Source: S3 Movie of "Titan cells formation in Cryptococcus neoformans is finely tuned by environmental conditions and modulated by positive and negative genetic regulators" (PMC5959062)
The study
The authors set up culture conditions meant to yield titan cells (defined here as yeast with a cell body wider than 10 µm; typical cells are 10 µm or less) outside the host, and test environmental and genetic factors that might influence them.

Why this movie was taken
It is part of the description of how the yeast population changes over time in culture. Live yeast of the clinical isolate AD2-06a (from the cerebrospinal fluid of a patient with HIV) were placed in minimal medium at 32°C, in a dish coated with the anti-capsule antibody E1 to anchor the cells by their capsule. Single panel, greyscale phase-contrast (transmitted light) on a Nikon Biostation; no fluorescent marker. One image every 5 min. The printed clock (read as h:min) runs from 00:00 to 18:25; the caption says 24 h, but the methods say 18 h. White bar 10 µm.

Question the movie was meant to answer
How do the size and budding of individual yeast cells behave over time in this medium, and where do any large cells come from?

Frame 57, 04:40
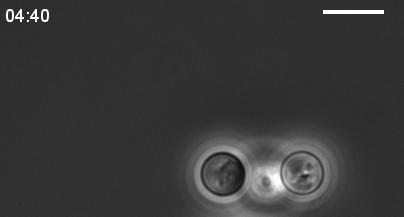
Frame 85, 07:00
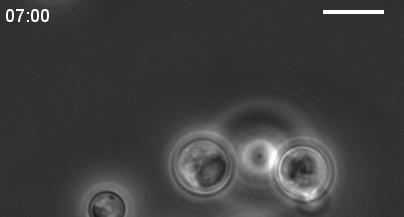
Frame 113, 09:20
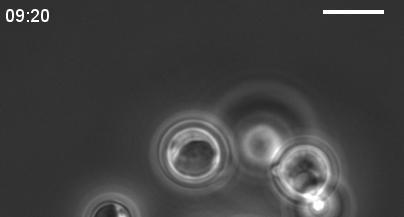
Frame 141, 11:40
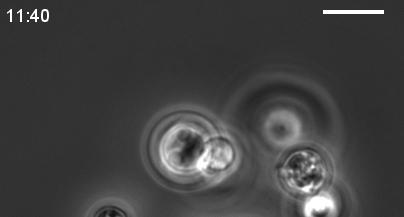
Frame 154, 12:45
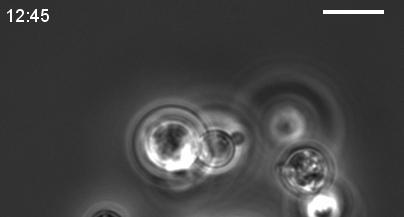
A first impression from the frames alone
Both founders stop swelling at about the same time and size, and the neighbour's growth slows before its bud is visible. Seen: the neighbour widens about 5.7 to 7.3 µm (02:20-04:40) and 7.3 to 8.7 µm (04:40-07:00), but only to roughly 9 µm by 09:20; its bud is first visible at about 09:35. The mother grows 7.1 to 8.3 µm and then holds at 8.3 µm from about 07:00. Inference: if spherical, the neighbour's volume gain falls from about 60 to about 16 cubic µm per hour during the last two hours before a visible bud, so growth was not simply redirected into that bud. Cells with different starting sizes and cycle positions reach similar plateaus together, which suggests a shared cue (medium change, secreted factor, rising cell density) or a size ceiling that then permits budding. From other work, cell density influences titan formation in this species. Only two cells, and defocus of the neighbour after 07:00 weakens the slowdown.

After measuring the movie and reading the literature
Two swelling yeast slow, but never fully stop
Two neighbouring yeast cells that swell for over six hours then slow to about a third of their speed or less at around the same time; one slows as its next bud appears, and the other seems to slow about two hours before its bud can be seen, where a focus change blurs the timing.

What could not be shown comes first. To claim that the neighbour slows before budding, one edge must be followed through frames 87-88, where the cell lurches. It cannot: the wall fringe fades, and with frames 84-91 removed the break cannot be placed. No z-stack exists to exclude a hidden bud, and no other movie contains swelling cells. Cause is untested throughout.

What is seen: two founders of a strong titan-forming isolate swell side by side, and 2 of 2 slow. The mother's wall goes from about 0.76 µm/h to 0.14-0.31, breaking at frame 77.5 (74.5-80.5) or, by a second method, 81.5 (75.5-87). Her wall bulges into a bud at frames 79-80. The neighbour goes from 0.84 to 0.51 µm/h by frames 72-84 and to roughly 0-0.25 in 91-113, depending on the edge. Its bud is faint at 113-114 and clear at 116.

Neither cell fully stops. The circle fit gives small positive rates in both, against the reader's word 'stop' and against my first draft. The first reader's 'same time' also cannot be judged finely: the break ranges overlap. I withdraw the earlier claim that they differ by 45-50 minutes. Similar timing in two cells is weak evidence for a shared cue, since the mother has an evident private reason, her bud. A general size needed for budding is doubtful: the mother was already budding at about 4.9 µm at time zero, and the daughter budded at about 5.9-6.0 µm. A ceiling specific to swelling cells remains untested. The mother abruptly vacuolates and shrinks at about 09:30 and does not recover, so she may be a poor partner for comparison; death is inference.

The best reading, that slowing accompanies each cell's own change to budding, is clean in 1 of 2 cells and I give it about even odds. The neighbour's two-hour gap speaks against the simple form of it.

The paper already plots the neighbour in Fig 3D: 11.0, 11.8 and 11.8 µm at 8, 10 and 12 h. That is still 0.4 µm/h between 8 and 10 h, faster than I measure. Its jump from 8.3 to 11.0 between 6 and 8 h may partly reflect a different ring (inference). Figs 6 and 8, S1 Fig and S1 Table add no single-cell growth.

The companion paper PMC5959073 reports cells that stopped enlarging and continued budding. What is left as new is only a possible pre-bud gap in one cell. Wall-stained z-stacks of many founders would decide it.

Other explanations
1. Shared external cue. About 0.15 (raised, since break ranges overlap). For: both slow between about 06:15 and 07:30; density and Qsp1 affect titan formation in populations. Against: the mother's bud alone accounts for her slowing; 2 cells in one field; no manipulation.

2. Size ceiling that permits budding. About 0.15. For: wall fringe about 8.3-8.6 µm in both at frame 84. Against: the mother was already budding at about 4.9 µm at time zero, and the neighbour's daughter budded at about 5.9-6.0 µm: 2 of the 4 budding events inspected came at clearly smaller sizes. A ceiling specific to swelling cells is not tested.

3. Focus change. About 0.35 that it sharpens, shifts or partly makes the neighbour's break. For: lurch at 87-88, lost wall fringe, disagreeing edges, break not placed once 84-91 are removed. Against: slower than before on all edges measured within 91-113.

4. Bud hidden under or over the neighbour since about 07:00. About 0.15. For: the bud is blurred when first seen. Against: its wall is about 5.2 µm at frame 141 and 5.8 at 146, whereas later buds reach nearly that size in about 65-90 min by eye. A hidden start of 30-60 min stays possible. No z-stack to test it.

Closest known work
Nearest: PMC5959073 (opened): live C. neoformans began to enlarge after 5-8 h, enlarged for 8-10 h, then 'stopped enlarging and continued budding'. Same: limited swelling, then budding. Differs: medium, CO2, temperature; no single-cell rate curve in passages read. Left as new: only a possible gap between slowing and a visible bud, in 1 of 2 cells.
PMC5959062 (source, opened): Fig 3D sizes of this cell.
PMC8510536 (opened): unbudded G2 arrest and Cln1 in titan formation; no growth curve in passages read.
PMC9426920 (opened): C. gattii titan cells bud before reaching critical size, then stop budding; density dependence.
PMC5959070 (opened): density-dependent titan induction.
PMC6763471 (opened): S. cerevisiae single-cell sigmoid volume curves with a maximum; mechanical basis for ordinary slowing.
My searches found no measured pre-bud slowing in swelling Cryptococcus; that is a limit of those searches.

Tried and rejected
Unseeded tracks lost the cells and were not used. A free-centre circle fit was added: it confirmed the mother's slowing, removed the 'stop' in both, and could not place the neighbour's break without frames 84-91. In the circle fit the neighbour's outer ring before frame 78 (1.0-2.4 µm/h) and after 118 jumps between rings and is not used; the mother's wall at 104-108 has no fit. Daughter as a third cell: 5.22 µm at frame 141, 5.73 at 144, 5.77 at 146, 5.73 at 149, 5.96 at 152 when her bud is seen; this hints at slowing before a bud, but she was coming into focus at 141-144, so it is not counted. Withdrawn from my first report: '45-50 min apart', 'nearly stop', and 'three flat fringes'.

